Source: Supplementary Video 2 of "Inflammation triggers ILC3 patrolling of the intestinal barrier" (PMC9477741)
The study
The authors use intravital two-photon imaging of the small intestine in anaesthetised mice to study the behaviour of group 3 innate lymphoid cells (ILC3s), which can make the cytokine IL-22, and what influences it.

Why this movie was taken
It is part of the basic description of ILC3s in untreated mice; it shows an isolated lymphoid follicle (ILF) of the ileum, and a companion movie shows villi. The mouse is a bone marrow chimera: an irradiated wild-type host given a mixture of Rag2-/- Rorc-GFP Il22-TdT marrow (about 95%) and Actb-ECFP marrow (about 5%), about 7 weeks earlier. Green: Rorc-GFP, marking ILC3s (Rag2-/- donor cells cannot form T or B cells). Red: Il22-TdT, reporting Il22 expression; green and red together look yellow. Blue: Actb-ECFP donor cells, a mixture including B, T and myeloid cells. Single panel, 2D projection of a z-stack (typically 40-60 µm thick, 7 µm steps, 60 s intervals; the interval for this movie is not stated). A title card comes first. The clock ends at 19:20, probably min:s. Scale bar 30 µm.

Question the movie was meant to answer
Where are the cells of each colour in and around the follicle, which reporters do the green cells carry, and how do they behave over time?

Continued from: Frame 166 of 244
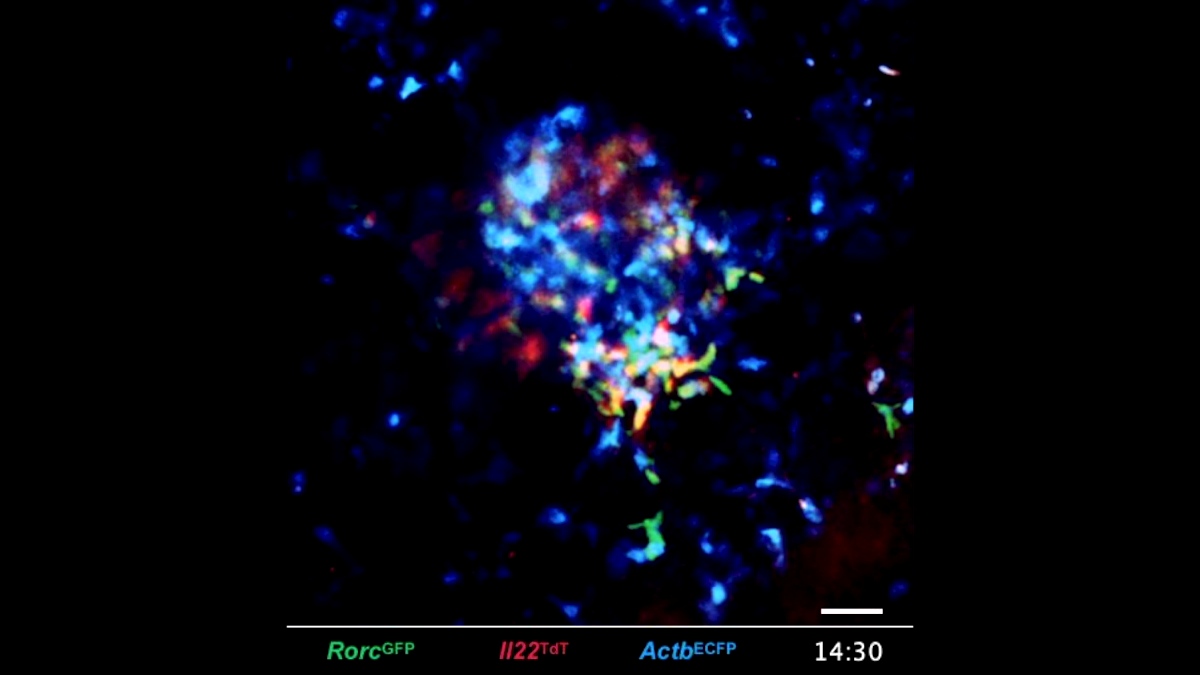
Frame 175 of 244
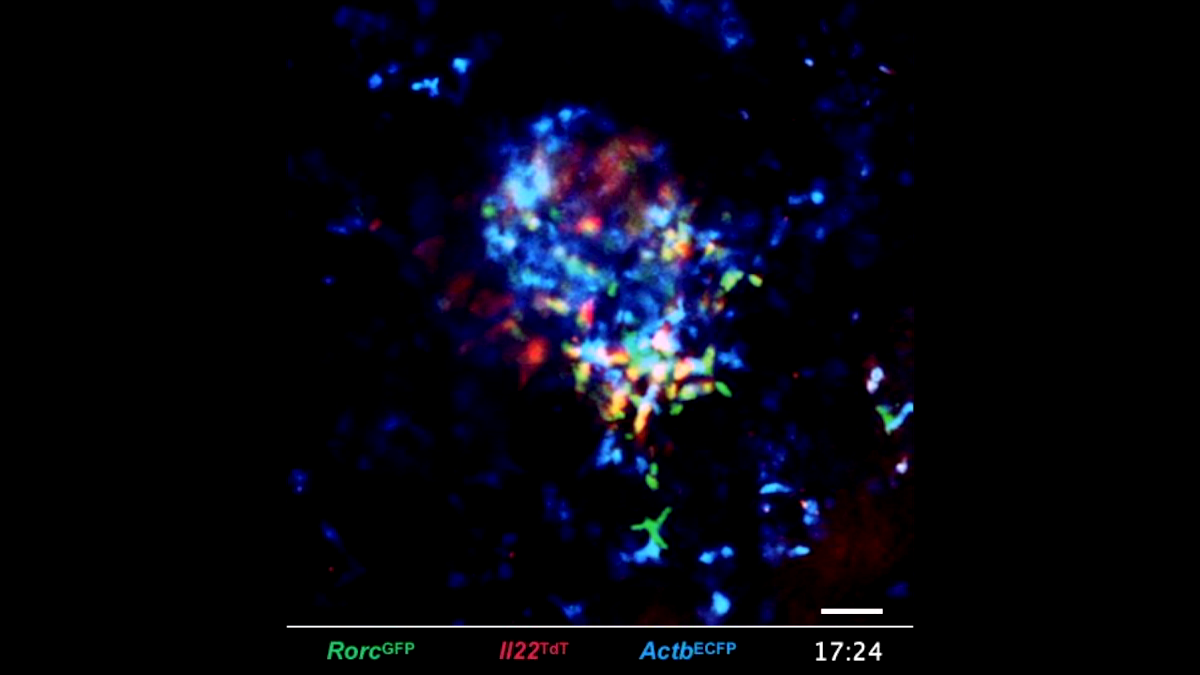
Mobile donor cells again make the approaches while ILC3s stay put. Over nearly three minutes, an ECFP cell outside the follicle crawls about 11 µm toward the GFP/TdT cells at the flank, at 4-5 µm/min and then more slowly, ending close beside them. Another in the ring around the presumed crypt travels about 13 µm. An isolated one fades within two minutes, probably leaving the imaged depth.

The follicle-tip ILC3 carries its visitor throughout: ECFP covers its inner end, branches, then stretches away from it, while the GFP/TdT body stays where it was. Small GFP and TdT spots beside this ILC3 brighten in the places where similar spots had dimmed, which favours depth shift over arrivals.

The branched ILC3 thickens briefly, then thins into slender diverging arms, the follicle-facing one longer, with its body in place and ECFP gathered at its base. This favours continuing local probing. The small GFP cell gains a lobe toward the follicle, either a new process or a second cell coming into view.

At the distant GFP cell, the nearby ECFP cell now overlaps and stretches along one side as the ILC3's arms reduce to a V. Prolonged contact is plausible, but stacking remains possible. TdT distribution is essentially unchanged.

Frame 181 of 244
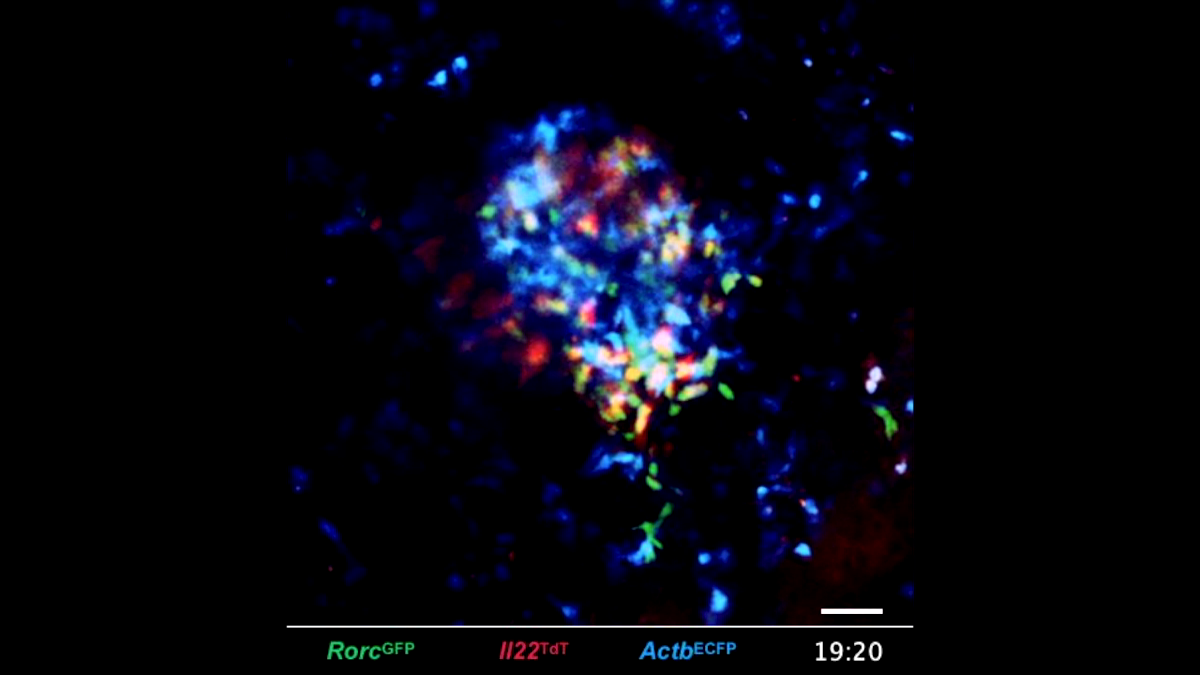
Two ILC3s outlast their visitors. At the distant one, ECFP that overlapped its side slides off within about a minute and stays outside it as the GFP cell, still in place, rounds its V into a lobed, elongated body. This weakens the prolonged contact I suggested, favouring a brief encounter or close passage. At the follicle tip, the ECFP that covered the inner end of the GFP/TdT ILC3 draws off into the follicle and is gone from it by the end, leaving the ILC3 where it was.

The branched ILC3 thins its side arm to a thread, leaving a slender follicle-facing arm and a short lower process, while ECFP stays at its base, so not every association is brief. Between it and the follicle tip, ECFP cells stretch sideways toward the small GFP cell, whereas the flank ILC3s keep their places.

At the follicle's opposite end, discrete GFP and TdT spots sharpen where GFP spots had dimmed earlier, so cells there have probably returned to the imaged depth; some may be Il22-expressing ILC3s.

Over 19 minutes, ILC3s mostly remodel locally among mobile donor cells. Stable TdT fits baseline Il22 expression but cannot show continuous transcription or secretion.

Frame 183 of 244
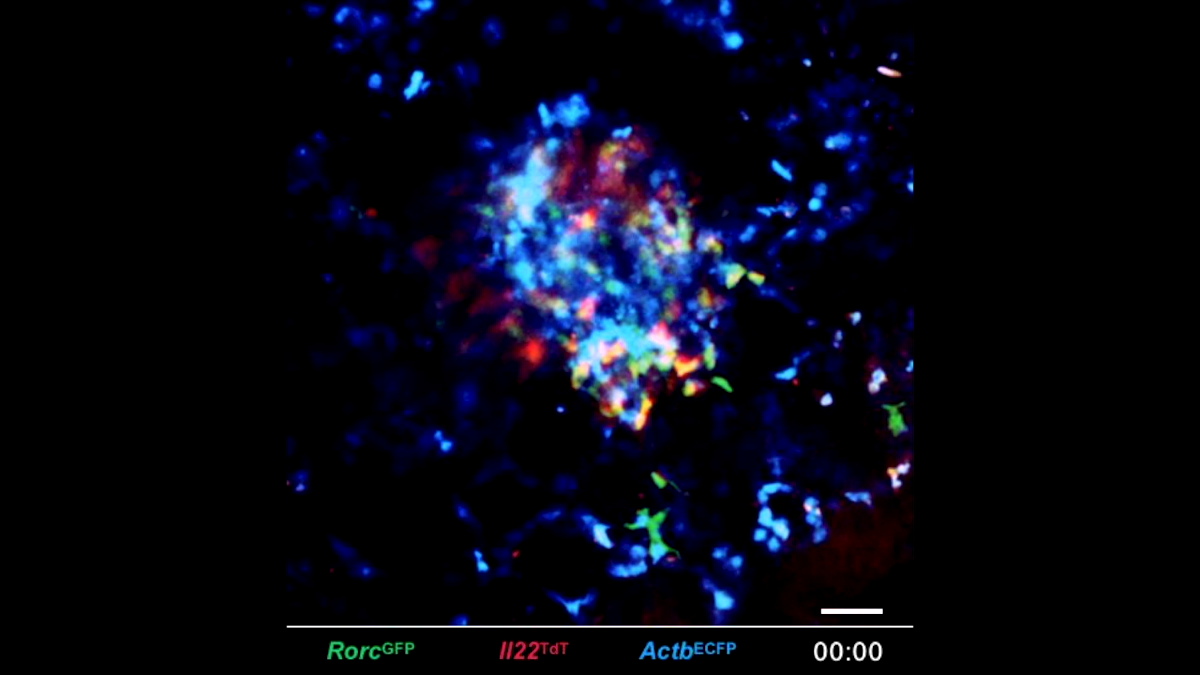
The clock returns to 00:00, so the recording is replaying. The sudden rearrangement is not cell behaviour, but it sets the start beside the end and tests whether small movements add up to migration.

For several ILC3s they do not. The flank pair, the follicle-tip GFP/TdT cell and the branched cell beyond the tip lie within about 5 µm of where they began after 19 minutes, as do the edge cell and the distant GFP cell, despite changes in shape; about 2 µm of that is shared tissue drift. A cell crawling directionally at the 4-6 µm/min of some ECFP cells could have covered 80-100 µm, so retention by adhesion or local cues remains likely.

ECFP cells turn over around them, and outside the follicle they also thin out: the start shows about 60 distinct ECFP bodies there, the end about 35, and the ring around the presumed crypt has largely broken up. ECFP within the follicle falls only about 10%, so uniform bleaching does not explain this; cells leaving the imaged volume, or a depth change in that tissue, would.

The main TdT-rich areas match at both times, including the diffuse flank patches, whose identity remains unresolved.

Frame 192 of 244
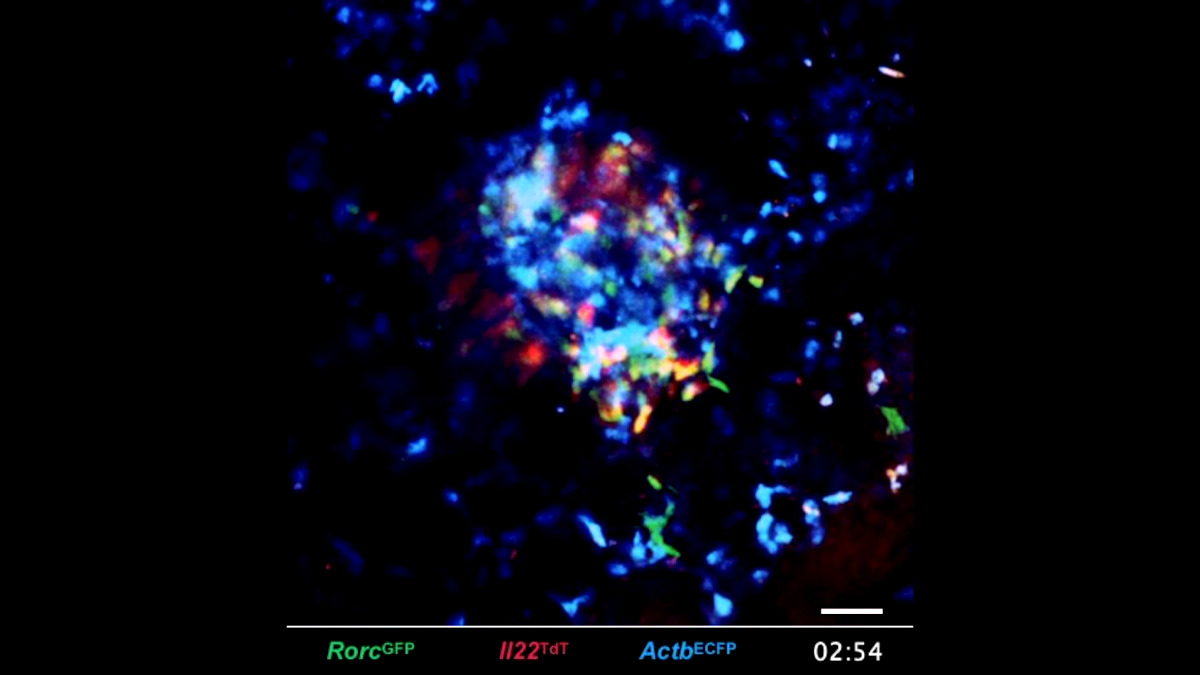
This is the same opening three minutes described earlier, now replayed, so it cannot count as independent support for ILC3 anchoring. It does show more of how the mobile cells travel. An ECFP cell in the tissue beside the follicle points a narrow process ahead, stretches along it, then draws its body forward and becomes compact, shifting about 15-18 µm. That sequence fits amoeboid crawling, with protrusion at the front and contraction at the rear. Elsewhere, what looks like a single ECFP body resolves into two that end about 14 µm apart; they were probably adjacent cells, since division would not normally look like this.

The branched ILC3 draws in its side arm, where ECFP had overlapped it, while ECFP gathers around its base. The lower process persists, so the remodelling is again local. Contact might prompt it, but later arm changes occurred without an obvious partner. The flank and tip ILC3s stay put, and TdT is unchanged.

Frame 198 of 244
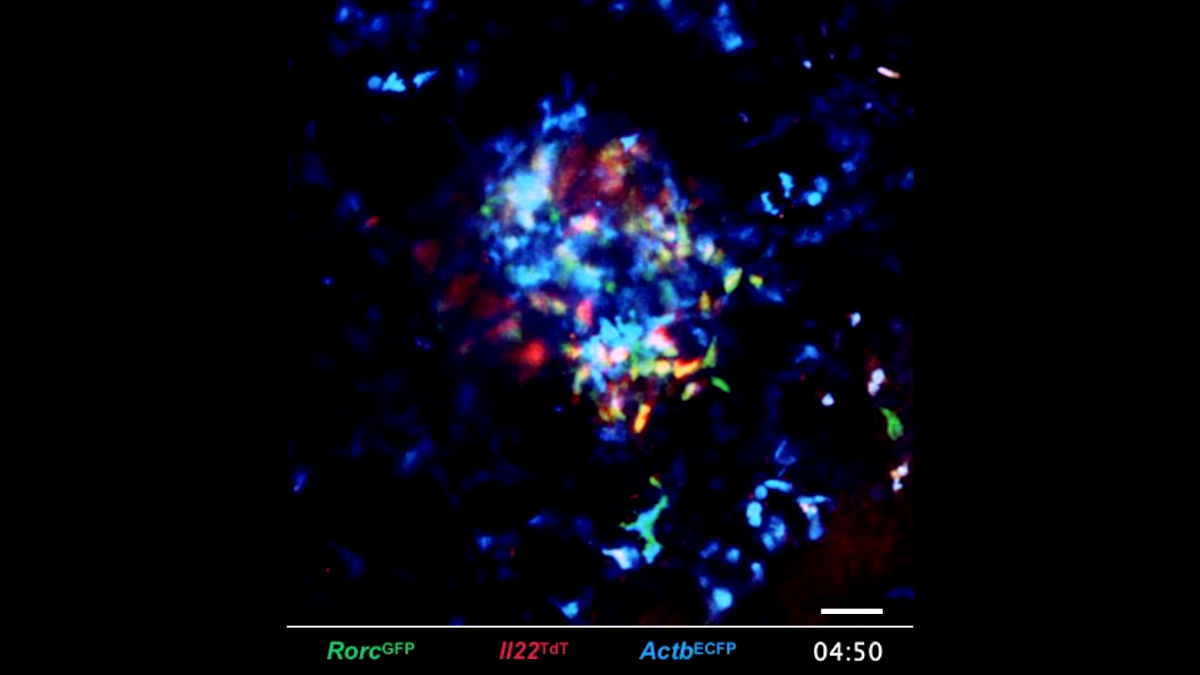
This is a second pass through minutes already described, so it adds detail rather than independent evidence: the ECFP signal on the branched ILC3 probably comes from a cell already at its base. Within a minute that signal arches up one flank, and by the end it covers much of the mid-body and upper arm, leaving GFP exposed on the opposite side. The elongated ECFP cell nearby moves about 13 µm toward the ILC3 in the first minute, then only a few more as it broadens, and remains separately visible. At least two mobile cells therefore converge on one resident ILC3, although passage at another depth remains possible.

In the presumed crypt ring, an angular ECFP body resolves into a rounded and an elongated one, probably neighbours separating, while the ring persists. The distant ILC3 smooths its ragged outline into a spindle in place. Tip and flank ILC3s hold position and TdT stays unchanged.

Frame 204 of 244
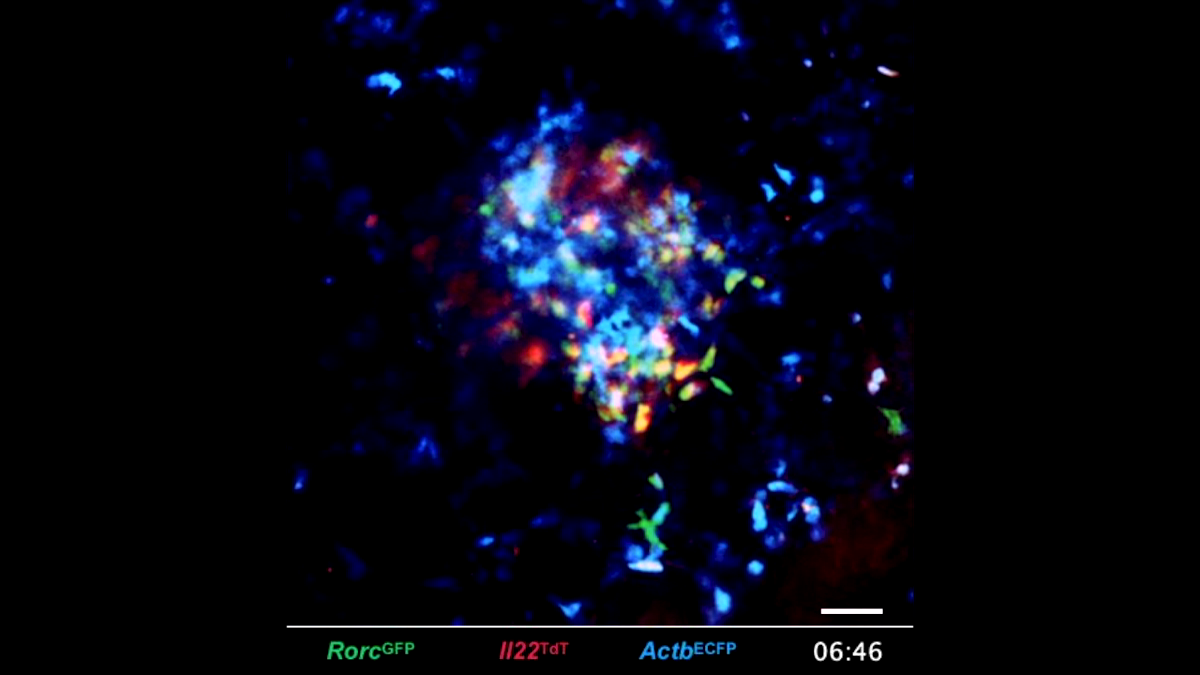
The replay reaches the separation already described, adding detail rather than new evidence: at least two mobile ECFP cells probably pass the same branched ILC3 in different directions. ECFP clears from the ILC3's lower body within the first minute, then condenses into a compact shape on the upper arm, roughly 10 µm farther along. This fits one cell crawling off upward. Meanwhile the elongated ECFP cell slides about 12 µm beneath the base and flattens beside a rounder neighbour. The uncovered GFP body stays in place with short processes, although depth overlap still limits any claim of contact. In that first minute ECFP also reaches the small GFP cell nearer the follicle, on its far side from the follicle, so a third donor cell is involved.

Far across the follicle, an ECFP cell draws about 10 µm away from its neighbours, so this motility is not confined to the ILC3's surroundings. On one side of the presumed crypt ring, a protrusion from the ECFP group there becomes a separate sliver inside the ring, perhaps an intraepithelial cell or one crossing at another depth.

The distant ILC3 roughens its outline in place, while tip and flank ILC3s and the TdT distribution hold.

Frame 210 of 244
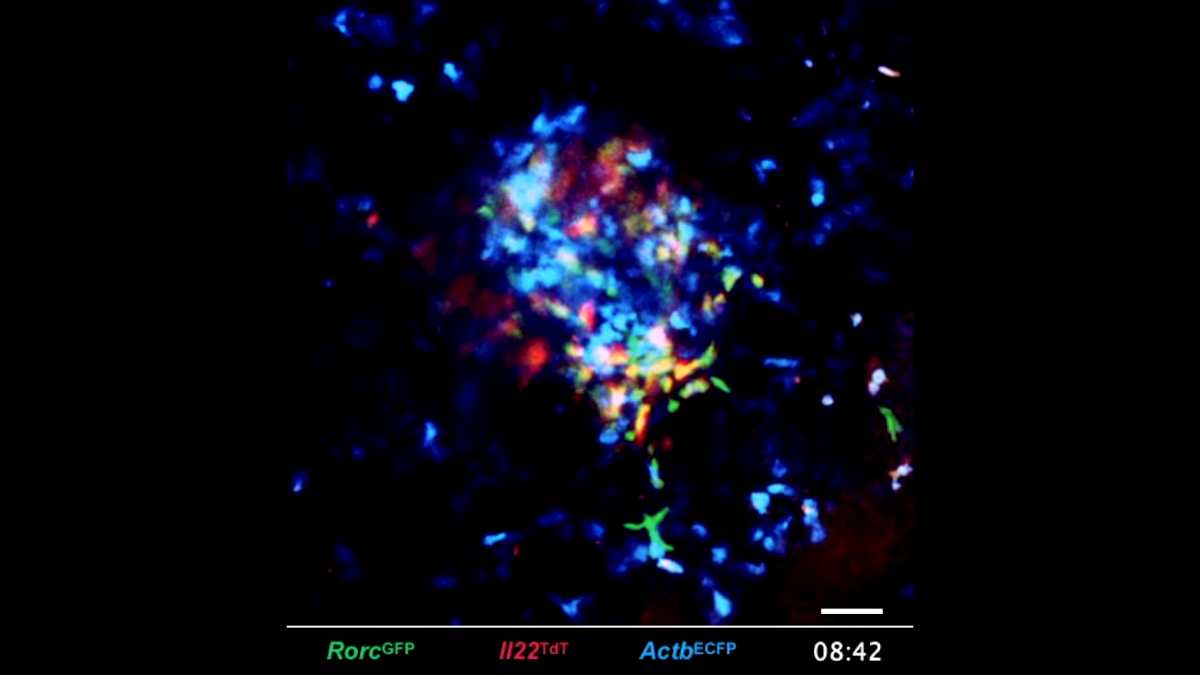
The small GFP cell between the branched ILC3 and the follicle has its own mobile partner. In this replay ECFP already covers one side of it while another ECFP cell still sits on the branched cell's arm; the signal then pushes out at the follicle-facing end and finally runs along the cell with GFP visible at both ends. That strengthens the earlier reading of two separate ECFP cells, this one gliding along its ILC3 toward the follicle.

On the branched ILC3, the ECFP cell shrinks toward the arm's tip and is gone within the next minute without reappearing beyond it, so it probably left the imaged depth. The ILC3 extends its side arm a few micrometres with its body in place. At its base, the flattened ECFP cell tilts and slides about 11 µm sideways.

Elsewhere, one ECFP cell beside the follicle stretches into a thin rod as a ring cell rounds up, consistent with amoeboid shape cycling. The small GFP and TdT spots around the narrowing tip ILC3 appear only in the last minute, favouring a depth shift or processes over new reporter expression. TdT distribution otherwise holds.

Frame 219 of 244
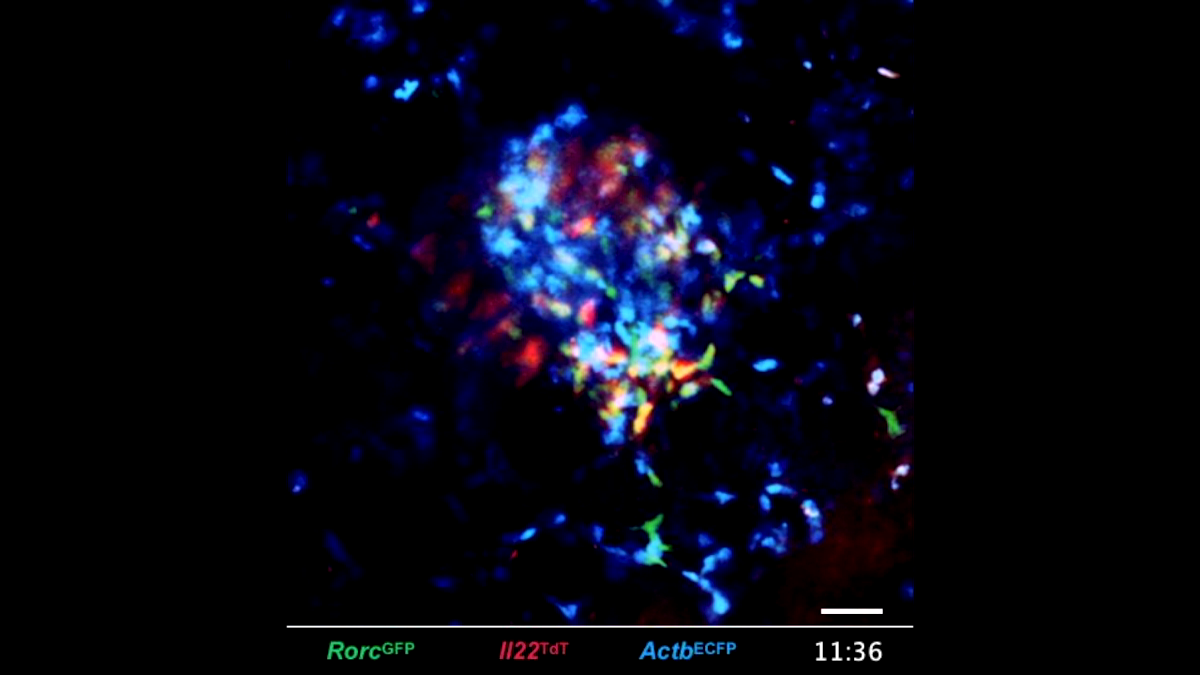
Donor cells keep moving between ILC3s that hold their positions. These minutes are a replay, so they refine earlier readings without adding independent evidence. One ECFP cell in the outlying tissue crawls about 16 µm at an even 5 µm/min and ends stretched along its path; it heads toward the branched ILC3 but stops some 60 µm short, so nothing here shows attraction. Beside the follicle, the thin rod draws into a compact oval while shifting about 8 µm toward the follicle, so its contraction accompanies displacement, as expected of amoeboid crawling.

At the small GFP cell, ECFP slides from its side to its follicle-facing end mostly within the first minute, then stays there. This fits a mobile cell passing and lingering, although overlap in depth cannot be excluded. The branched ILC3 gathers in its side arm in that same minute as ECFP reaches its lower body. Contact could trigger the withdrawal, but the order is unresolved.

Several TdT patches on the follicle flank sharpen together late on, more likely a depth or tissue shift than synchronised Il22 induction.

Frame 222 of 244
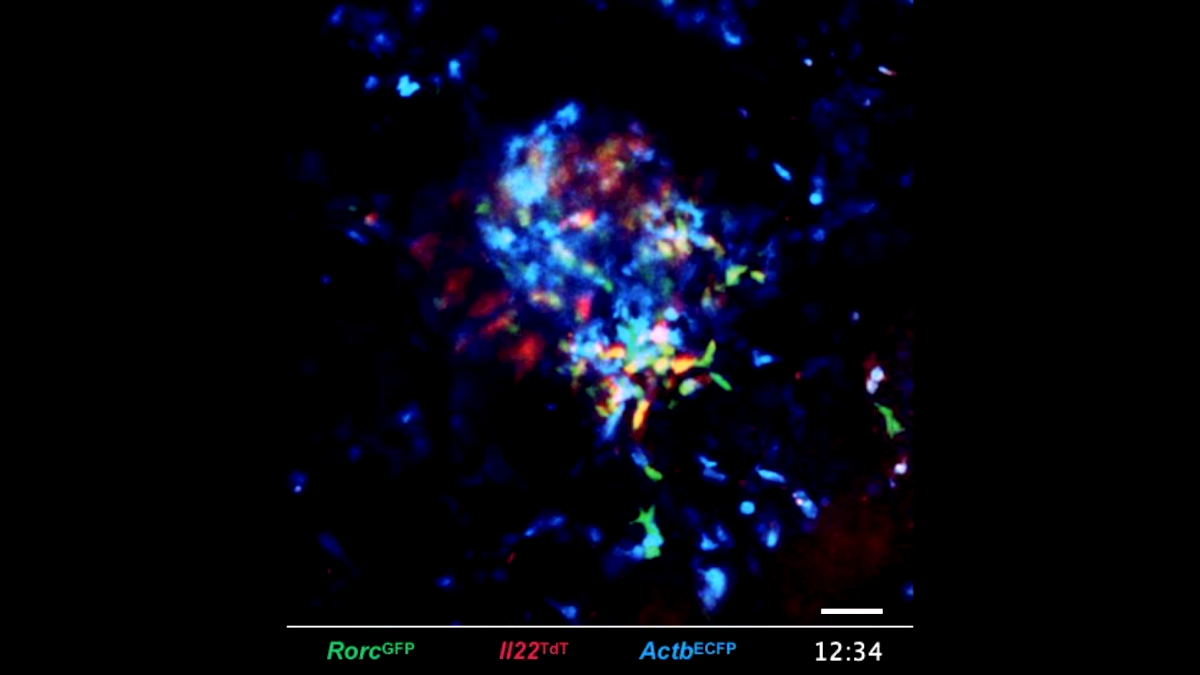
This minute's replay separates tissue movement from cell movement. The flank, tip and small GFP cells shift about 2-4 µm in the same direction, so most of that displacement is the gut wall moving, not ILC3s crawling. The shift is uneven: the presumed crypt ring moves 6-8 µm and the large ECFP cell below it about 9 µm, so the opened ring and the bulky mass there cannot be taken as donor-cell migration.

Some ECFP cells change more than their surroundings do. Next to the tip ILC3, where the tissue moves only about 2 µm, a blocky ECFP body becomes a spindle nearly 20 µm long that points outward, with its inner end still at the follicle, which fits protrusion before relocation. The compact oval beside the follicle turns angular but hardly advances, so reshaping does not always produce displacement.

The branched ILC3 no longer shows its lower processes while ECFP covers its mid-body, yet it has two short follicle-facing processes and a thread-like side arm. Retraction, spontaneous or prompted by contact, would fit, but so would the tilt of the moving tissue. The small GFP cell keeps its ECFP neighbour, and the TdT distribution is unchanged.

